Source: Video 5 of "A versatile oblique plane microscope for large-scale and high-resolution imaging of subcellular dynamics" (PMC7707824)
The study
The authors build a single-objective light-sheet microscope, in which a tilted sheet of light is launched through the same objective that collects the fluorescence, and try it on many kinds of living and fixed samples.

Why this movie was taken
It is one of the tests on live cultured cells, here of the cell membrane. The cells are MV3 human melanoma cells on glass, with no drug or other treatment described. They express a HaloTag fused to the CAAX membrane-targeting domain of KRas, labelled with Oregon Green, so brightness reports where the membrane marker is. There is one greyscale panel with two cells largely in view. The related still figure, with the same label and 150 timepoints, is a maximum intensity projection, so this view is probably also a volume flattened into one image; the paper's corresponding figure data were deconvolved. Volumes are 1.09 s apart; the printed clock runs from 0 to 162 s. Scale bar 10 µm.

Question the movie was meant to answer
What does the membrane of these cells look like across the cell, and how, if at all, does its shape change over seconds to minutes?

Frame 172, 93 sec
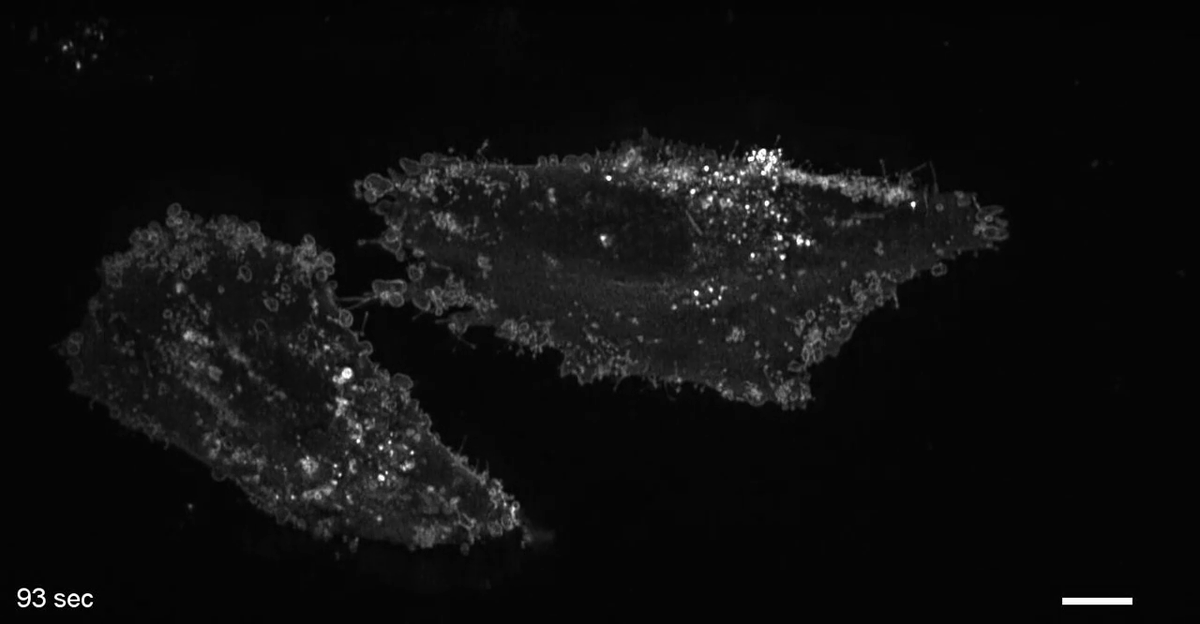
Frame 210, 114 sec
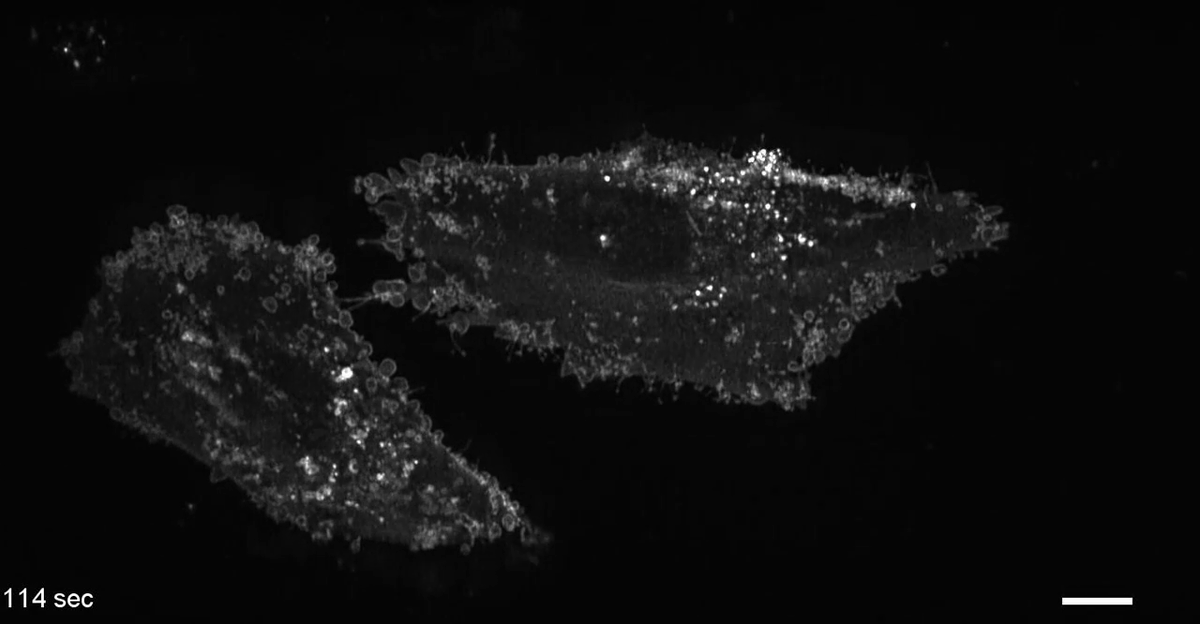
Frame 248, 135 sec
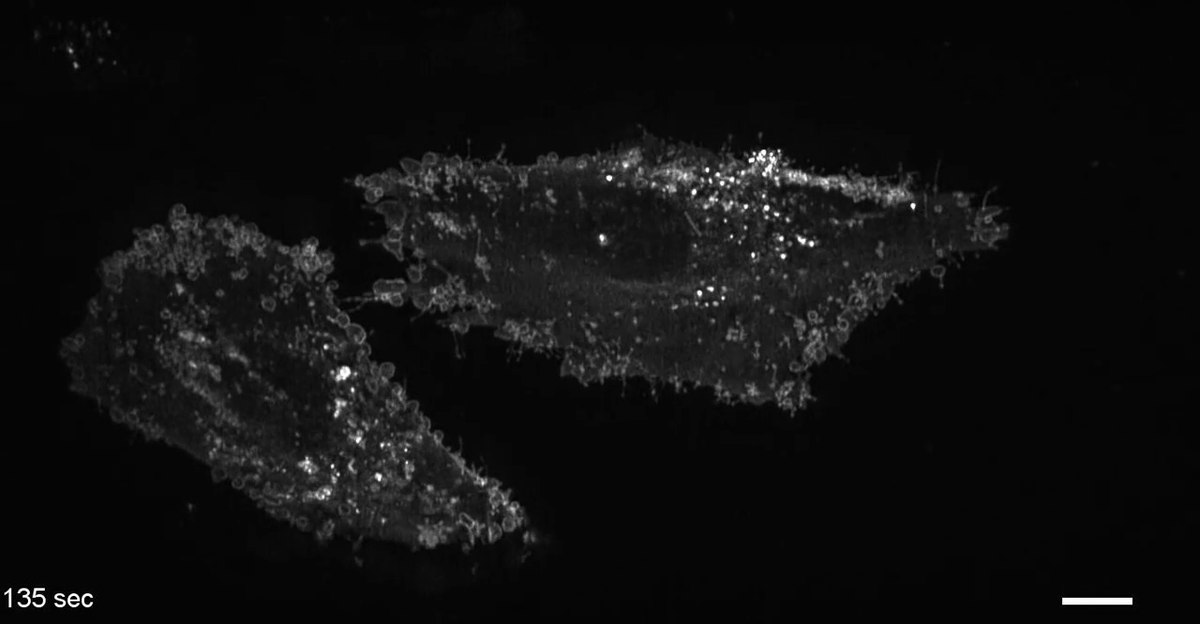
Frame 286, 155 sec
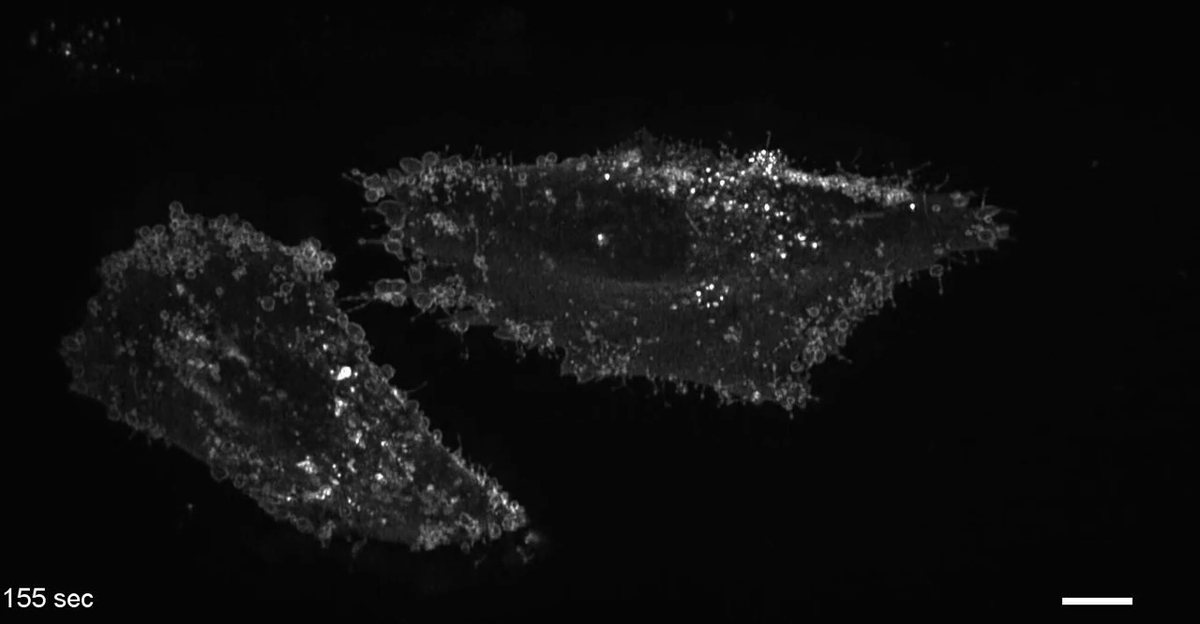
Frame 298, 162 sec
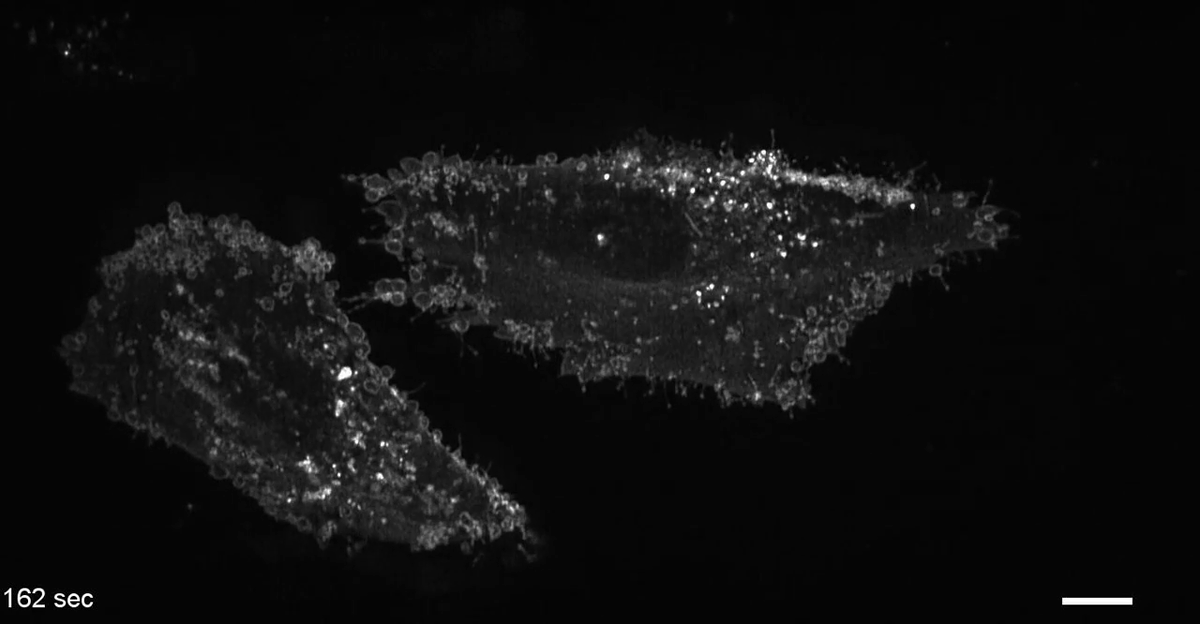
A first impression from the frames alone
Filament beading is not confined to the two gap fibres. The notes report the two gap fibres changing from smooth to beaded after about 114 s. In the close-ups, free filaments on the neighbour's lower margin and upper edge also look knobbed or swollen-tipped in the last third (clearest from about 125 s), whereas early ones are mostly plain threads. Pearling of filaments that bridge nothing would argue against pulling between the cells as the only cause. It would point to a cell-wide change such as lost actin cores, altered membrane tension or osmotic state, bound curvature-inducing protein, or light stress. The extension to free filaments is my reading of sampled frames and is less certain than the gap fibres.

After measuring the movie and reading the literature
Bead strings are clearest in two gap fibres
Two thin membrane fibres in the gap between two melanoma cells turn from smooth threads into strings of beads at about 100-120 seconds, while most unattached threads show at most a swollen tip, often present from the start, and a few carry more than one swelling.

The question is whether the beading of gap fibres is shared by filaments that bridge nothing. The deciding test, raw volumes with an actin or tension readout, could not be run, and no other movie helps (0 of 2).

The beading itself is real in 2 of 3 gap filaments; the third is lost during the movie. Both fibres are smooth early and beaded late, with sustained onset at 113 and 118 s. That near-coincidence should not be pressed: the upper fibre is already changing at 97-113 s, the lower one has raised contrast from 64 s, and its second bead is common only after 145 s. Beads sit 0.9-1.2 µm apart, and the upper profile becomes more repeatable from volume to volume, the opposite of noise. Deconvolution is still a possible contributor, more so for the lower fibre, which dims at the end.

Free filaments agree with the first reader only in part. Swollen tips are common late, but also early: 42 of 60 lower-margin and 47 of 81 left upper-edge detections before 60 s exceed a knob ratio of 1.5, and 3 of 8 enlarged areas show a knob in frame 1. This largely meets the reader's own refuting condition for tips. Very large knobs do become more frequent, yet the adjusted trend includes zero.

Along the shaft, gap fibres reach about 0.70 beads per 10 pixels, the neighbour's free shafts 0.37, and the other cell's early free shafts 0.31, so 0.37 is close to background. Two measurements go against a clean separation: the neighbour's free shafts become more uneven after adjustment, including on the right upper edge, and 2 of 8 areas show more than one swelling on a free filament.

My reading is therefore modest: tip swelling of free filaments, already shown in the paper's Figure 3-figure supplement 2, plus a later bead-string change that is strongest in the two gap fibres. It resembles known pearling of held tubes and retraction fibres under tension or osmotic change. A change across the neighbour cell that shows best in held fibres is the main rival. A change throughout both cells is not supported, because the other cell's shafts show no clear trend.

What is seen: smooth-to-beaded change in two fibres, early tip knobs, many late smooth filaments. What is untested: attachment, tension, actin, osmotic state and light dose. The two fibres share a base and amount to one event in one pair of cells.

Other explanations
Change across the neighbour cell (actin core loss, osmotic state, membrane tension, light stress), stronger in the gap fibres only because they are held, brighter or longer: for, adjusted shaft trends on the neighbour including its right upper edge, the multi-swelling corner and left-edge filaments, rounded blebs by the end (not counted). Against, many late smooth filaments, no clear shaft trend in the other cell, knobs before 60 s. About 0.3. 'Cell-wide in both cells' is not supported.
Deconvolution or display artefact: for, no raw version of this movie; cell texture rises slightly (cyt 4.4 to 5.0); lower fibre dims from 31.8 to about 21-23 by the end. Against, the upper fibre is not dimmer than at the start (18.4 to 26-30), and its beads persist in place. About 0.15 for the gap fibres.
Pulling between cells: compatible, but cell separation and strain were not measured; undetermined, and can be part of either reading above.
Curvature-inducing protein or cargo: not testable with one membrane label; about 0.05.

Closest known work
Nearest: PMC9950420 (opened by passages): an abrupt tension rise produces pearling swellings at random places along a held membrane tube. Same: several swellings on a thin held tube. Differs: tubes from plasma-membrane vesicles, imposed tension.
PMC11900186 (opened by passages): hypotonic shock makes smooth retraction fibres of live cells bulge within tens of seconds, >80% at three-way junctions. Same: live attached fibres, timescale. Differs: imposed shock, junction bias.
PMC7707824 (source, opened by passages): tip bleb after buckling on a free filopodium of these cells; no bridging-fibre beading found.
PMC7018976 (opened by passages): theory of beaded nanotubes; no live transition.
PMC8960877 (opened by passages): filopodial twist and buckling; no beading in the passages returned.
PMC11706780 (search entry only): axon pearling altered by osmotic and membrane treatments.
Left as new: only a timed smooth-to-beaded change in 2 gap fibres of one untreated cell pair, with weaker change in nearby free filaments.

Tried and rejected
1) First lower-fibre trace stepped at about 66 s together with a single-volume shift, most likely from its endpoint search; re-traced, where contrast is still raised from 64 s. 2) A pooled tip-knob rise as proof of late change: adjusted trend includes zero, although knobs >2 are more frequent late. 3) Simultaneous onset within 5 s: dropped as a claim because it depends on threshold. 4) 'Free filaments never carry several swellings': dropped. 5) Automatic detections (1146) are repeated sightings with some mislabelled gap stubs; P values in a check are not relied on. 6) Bleb increase seen, not counted. 7) Bleaching: cell-body brightness flat (35.6 to 36.6), but display scaling could hide it. 8) Free filaments were not tracked as individuals, so no n of filaments is given.

